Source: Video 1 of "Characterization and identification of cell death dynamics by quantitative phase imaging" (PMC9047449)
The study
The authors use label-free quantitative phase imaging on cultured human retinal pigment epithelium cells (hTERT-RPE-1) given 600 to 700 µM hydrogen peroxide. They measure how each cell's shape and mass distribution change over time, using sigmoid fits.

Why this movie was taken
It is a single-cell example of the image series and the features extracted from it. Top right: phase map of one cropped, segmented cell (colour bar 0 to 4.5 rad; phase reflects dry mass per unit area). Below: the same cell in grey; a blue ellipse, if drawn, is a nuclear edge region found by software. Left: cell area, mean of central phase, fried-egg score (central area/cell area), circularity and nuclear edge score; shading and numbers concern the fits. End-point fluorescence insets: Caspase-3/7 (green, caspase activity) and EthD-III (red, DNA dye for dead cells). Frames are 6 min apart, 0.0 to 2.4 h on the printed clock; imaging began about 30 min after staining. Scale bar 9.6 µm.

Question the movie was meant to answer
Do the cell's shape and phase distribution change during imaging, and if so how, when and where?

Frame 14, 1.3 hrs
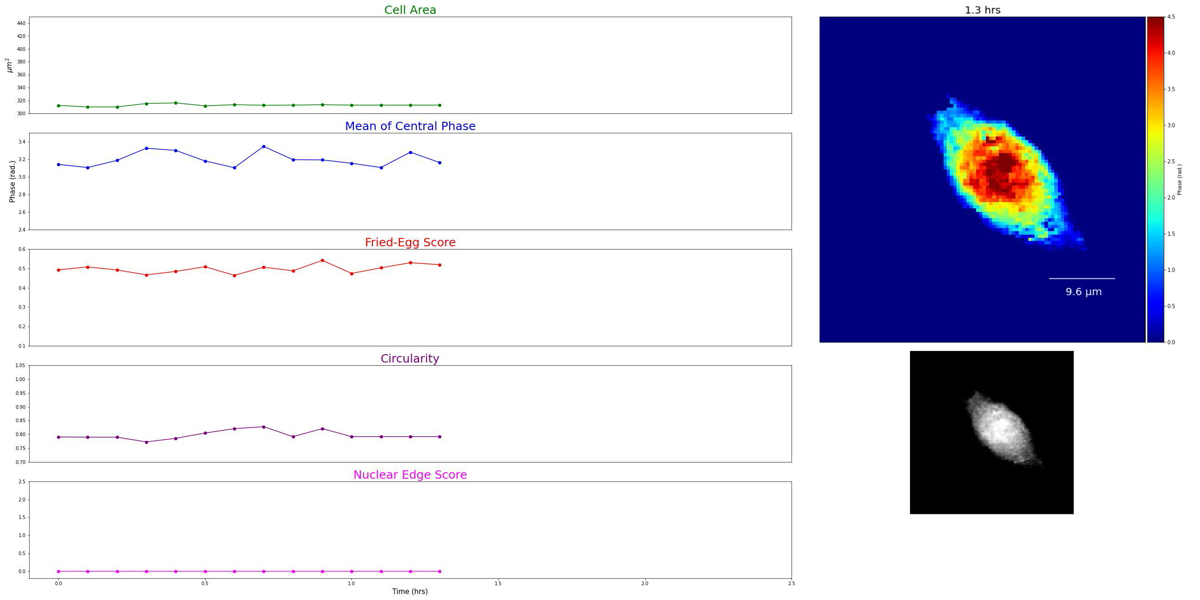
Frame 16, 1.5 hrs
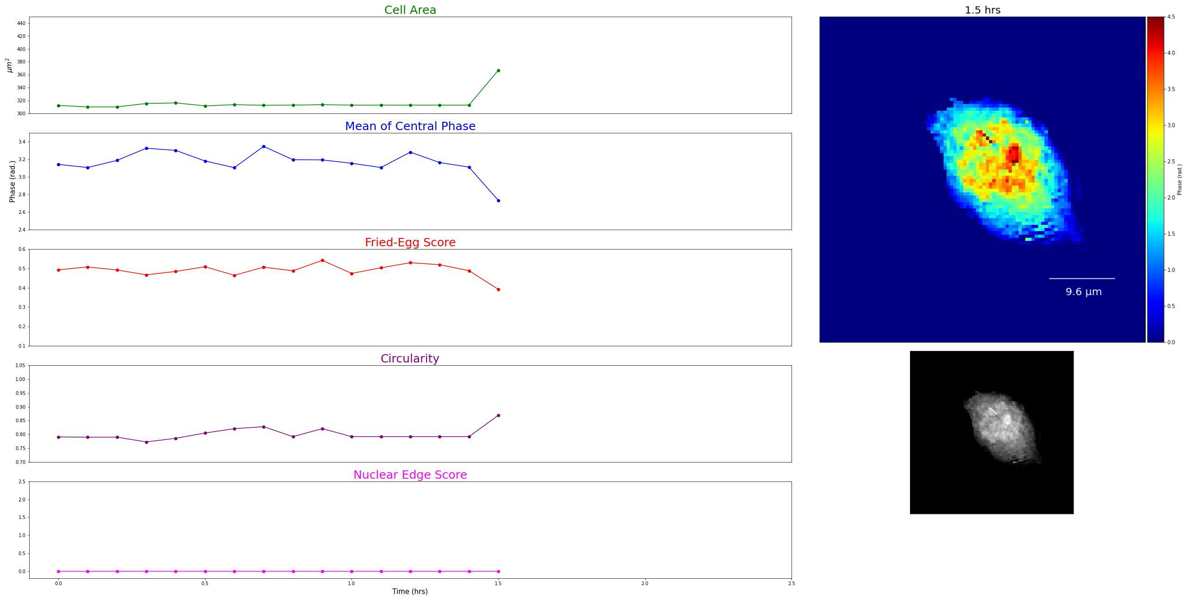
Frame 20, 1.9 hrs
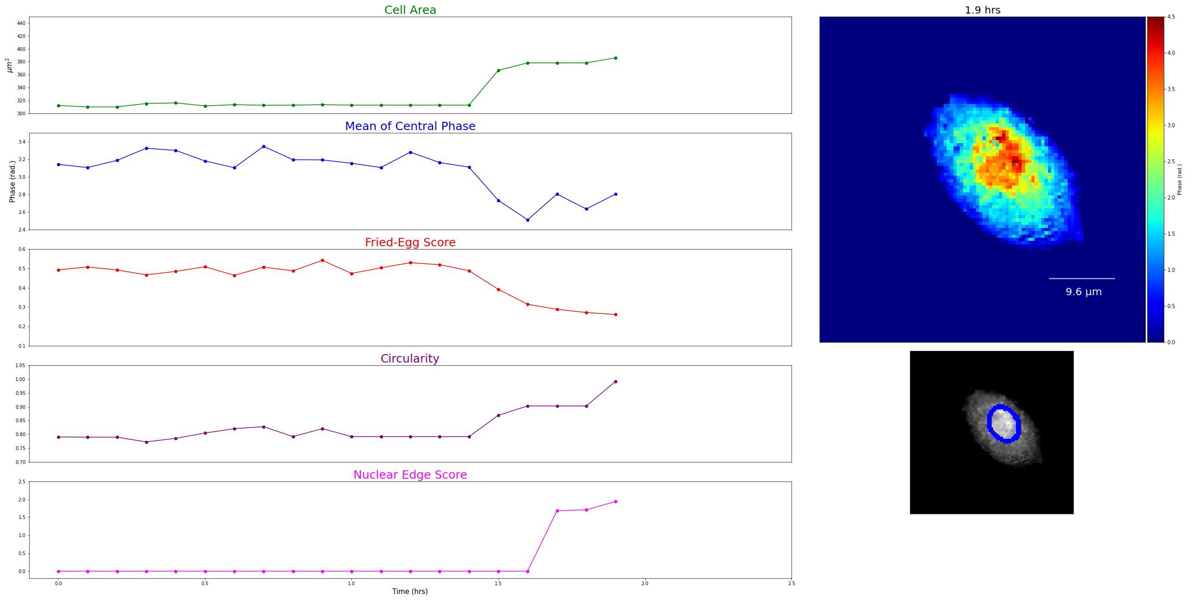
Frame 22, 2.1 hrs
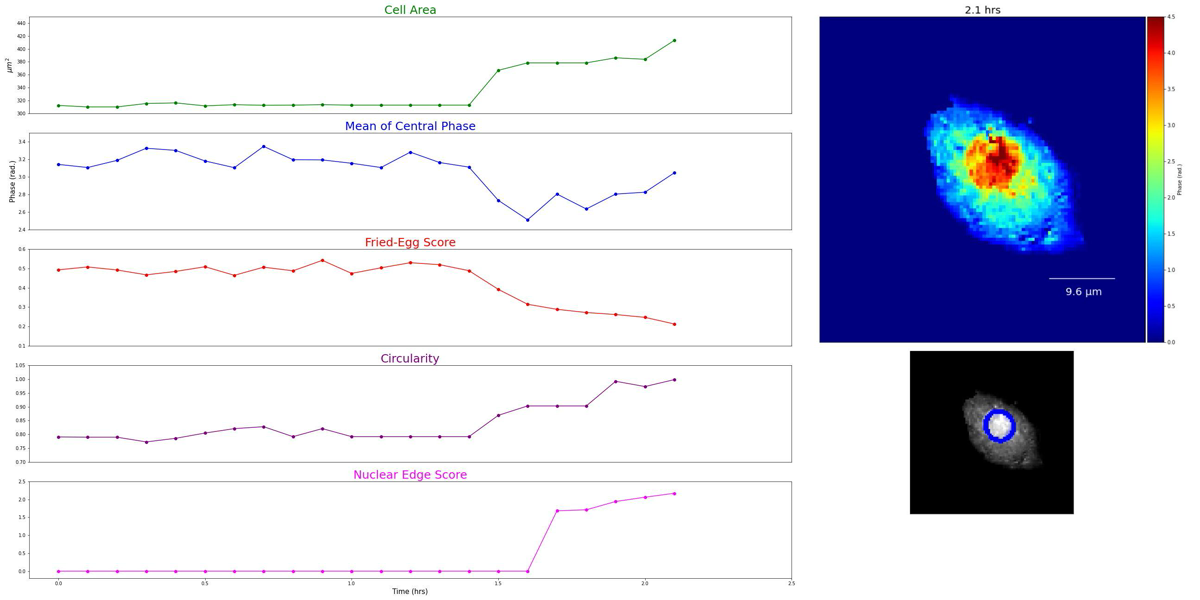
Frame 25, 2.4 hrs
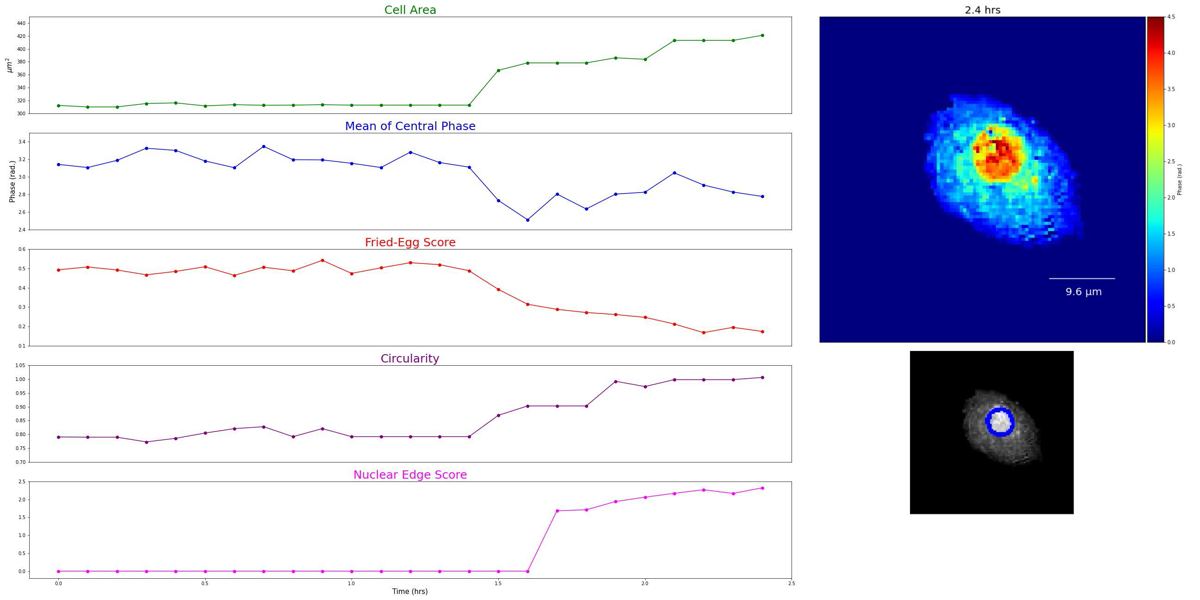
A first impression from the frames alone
The centre thins, then becomes dense again: a rebound that a single sigmoid cannot describe. Frames: central phase falls to about 2.5 rad at 1.6 h, wavers between about 2.6 and 2.8, then reaches about 3.04 rad at 2.1 h, while the whole cell's summed phase does not rise correspondingly. At 1.6 h the faded centre looks like a patchy, incomplete rim around a less dense interior. By 1.7 to 2.1 h the same region is a filled dense body. Inference: the nucleus may first dilute or swell with the cell and then condense. Ring-like peripheral chromatin condensation is known in apoptosis, so the rim could be an early stage, but perinuclear organelles around a paler nucleus would look the same. A change in the pixels the software calls central could add to the rebound.

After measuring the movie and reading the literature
Dying cell's centre fades, then partly recovers
In one peroxide-treated cell, the thick centre suddenly thins as the cell spreads and then partly recovers over about half an hour as the remaining material concentrates into a smaller central body, probably the shrinking nucleus, with no lasting gain of material.

No decisive test of the mechanism can be run here: there is no chromatin, envelope or membrane-integrity time course, and phase mixes height with density. The evidence is one apoptotic cell.

In that cell (1 of 1) the centre is stable for about 1.4 h and then loses about a third of its phase by 1.6 h while the cell spreads. In a fixed mask over the later dense body, phase falls from 3.75 to 2.62 rad, rises to 3.60 at 2.1 h and ends at 3.21, against frame-to-frame noise of 0.15. With the mask chosen by the same rule in each movie, the necrotic and normal cells (0 of 2) show no rebound. So the observation is real and is not made only by the software's changing central region.

It is smaller than it looks. Both extremes are single frames. Leaving out the minimum, the rise is 0.38 rad in a tracked 2.5 um core but 0.17 in a 4 um disc, near noise. A larger mask drawn before onset shows no lasting rise, the authors' trace ends near its 1.5 h value, and some rank tests are not significant. The nuclear share of phase merely returns to its value just before onset.

What changes more clearly is concentration. The ratio of phase within 4 um to that within 7 um goes from 0.403 at 1.5-1.7 h to 0.480 at the end, against 0.417 (SD 0.008) before onset, and the steepest edge moves inward. Compaction after spreading and some mass loss fits best. That this is chromatin condensing after nuclear swelling is inference; thinning of cytoplasm around an unchanged nucleus is the main rival, and a milder concentration rise in the necrotic cell (0.379 to 0.431) warns against calling it specific to apoptosis.

Two parts fail. The rim at 1.6 h appears in one frame and lies within noise surrogates once defect pixels are masked. A single sigmoid does describe the plotted trace by the paper's standard (R2 0.876, amplitude -0.146 against the printed -0.15), although the window ends before the peak.

Fig. 4 of the paper plots the dip and rise without comment; no other figure opened gives an apoptotic central-phase time course. Nuclear enlargement followed by steady condensation was followed with H2B-GFP in HeLa apoptosis (PMC4807926). What is left as new is a label-free trace from one cell. A histone reporter and a membrane dye, followed in many cells, would decide between the readings.

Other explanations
1. Flattening lowers the centre, then cytoplasm thins or leaks around a nucleus that keeps its mass, with little true condensation (about 25%). For: area up, ring phase down (2.05 to 1.64 rad, 1.6-2.1 h), no lasting gain in the larger mask, concentration also rises in the necrotic cell. Against: tracked 2.5 um core rises 0.38 rad with the minimum left out.
2. Software mask selection as sole cause (under 5%). For: central area shrinks from about 153 to 57 um2. Against: fixed and tracked discs also rise.
3. Frame-level gain, focus or background error as sole cause (about 5%). For: nuclear and peripheral changes correlate (r 0.75); the extremes are single frames. Against: gain correction, and the same measure in 2 of 2 control movies shows no rebound.
4. Ring-like peripheral chromatin at 1.6 h (about 5%, separate from the cause of the rebound). Against: one frame, within surrogates once defects are masked; perinuclear organelles would look the same.

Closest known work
Nearest: PMC4807926 (opened), H2B-GFP HeLa cells, actinomycin D: nuclear volume largest at onset, then a steady fall to about 40%, with discontinuous peripheral chromatin at an intermediate stage. Same: enlargement then condensation over tens of minutes. Differs: chromatin marker, 3D, cell shrinkage rather than area increase, no phase. Left as new: only a label-free phase trace of a fall and partial recovery in one spreading, peroxide-treated RPE-1 cell.
PMC6994697 (opened by keyword): QPI of apoptotic and lytic death by whole-cell density and dynamics; no nuclear dip and recovery in passages seen.
PMC8413278 (opened by keyword): phase height up in apoptosis (chromatin condensation suggested), down in necroptosis (pores suggested); not both in one cell in passages seen.
PMC11174527 (opened by keyword): tomography; apoptotic nuclei smaller with higher refractive index; groups of cells.
PMC10657445 (opened by keyword, one passage returned): NINJ1 and membrane permeabilisation in H2O2-induced and secondary necrosis; background only.

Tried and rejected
Software-mask artefact as sole cause: rejected by fixed and tracked discs. Lasting gain of central mass: not supported. Gain error: corrected, rebound stays. Late-mask selection bias: the same rule gives no rebound in 2 of 2 control movies. Rim: not separable from noise with 25 surrogates. A claim that compaction is absent from necrosis: dropped, since the necrotic cell's concentration index also rises. First decoding used wrong panel bounds and was discarded. Display saturation clips up to 29% of nuclear-mask pixels before onset, so the fall may be understated. Ten literature searches were used; they cover open-access titles and abstracts only.

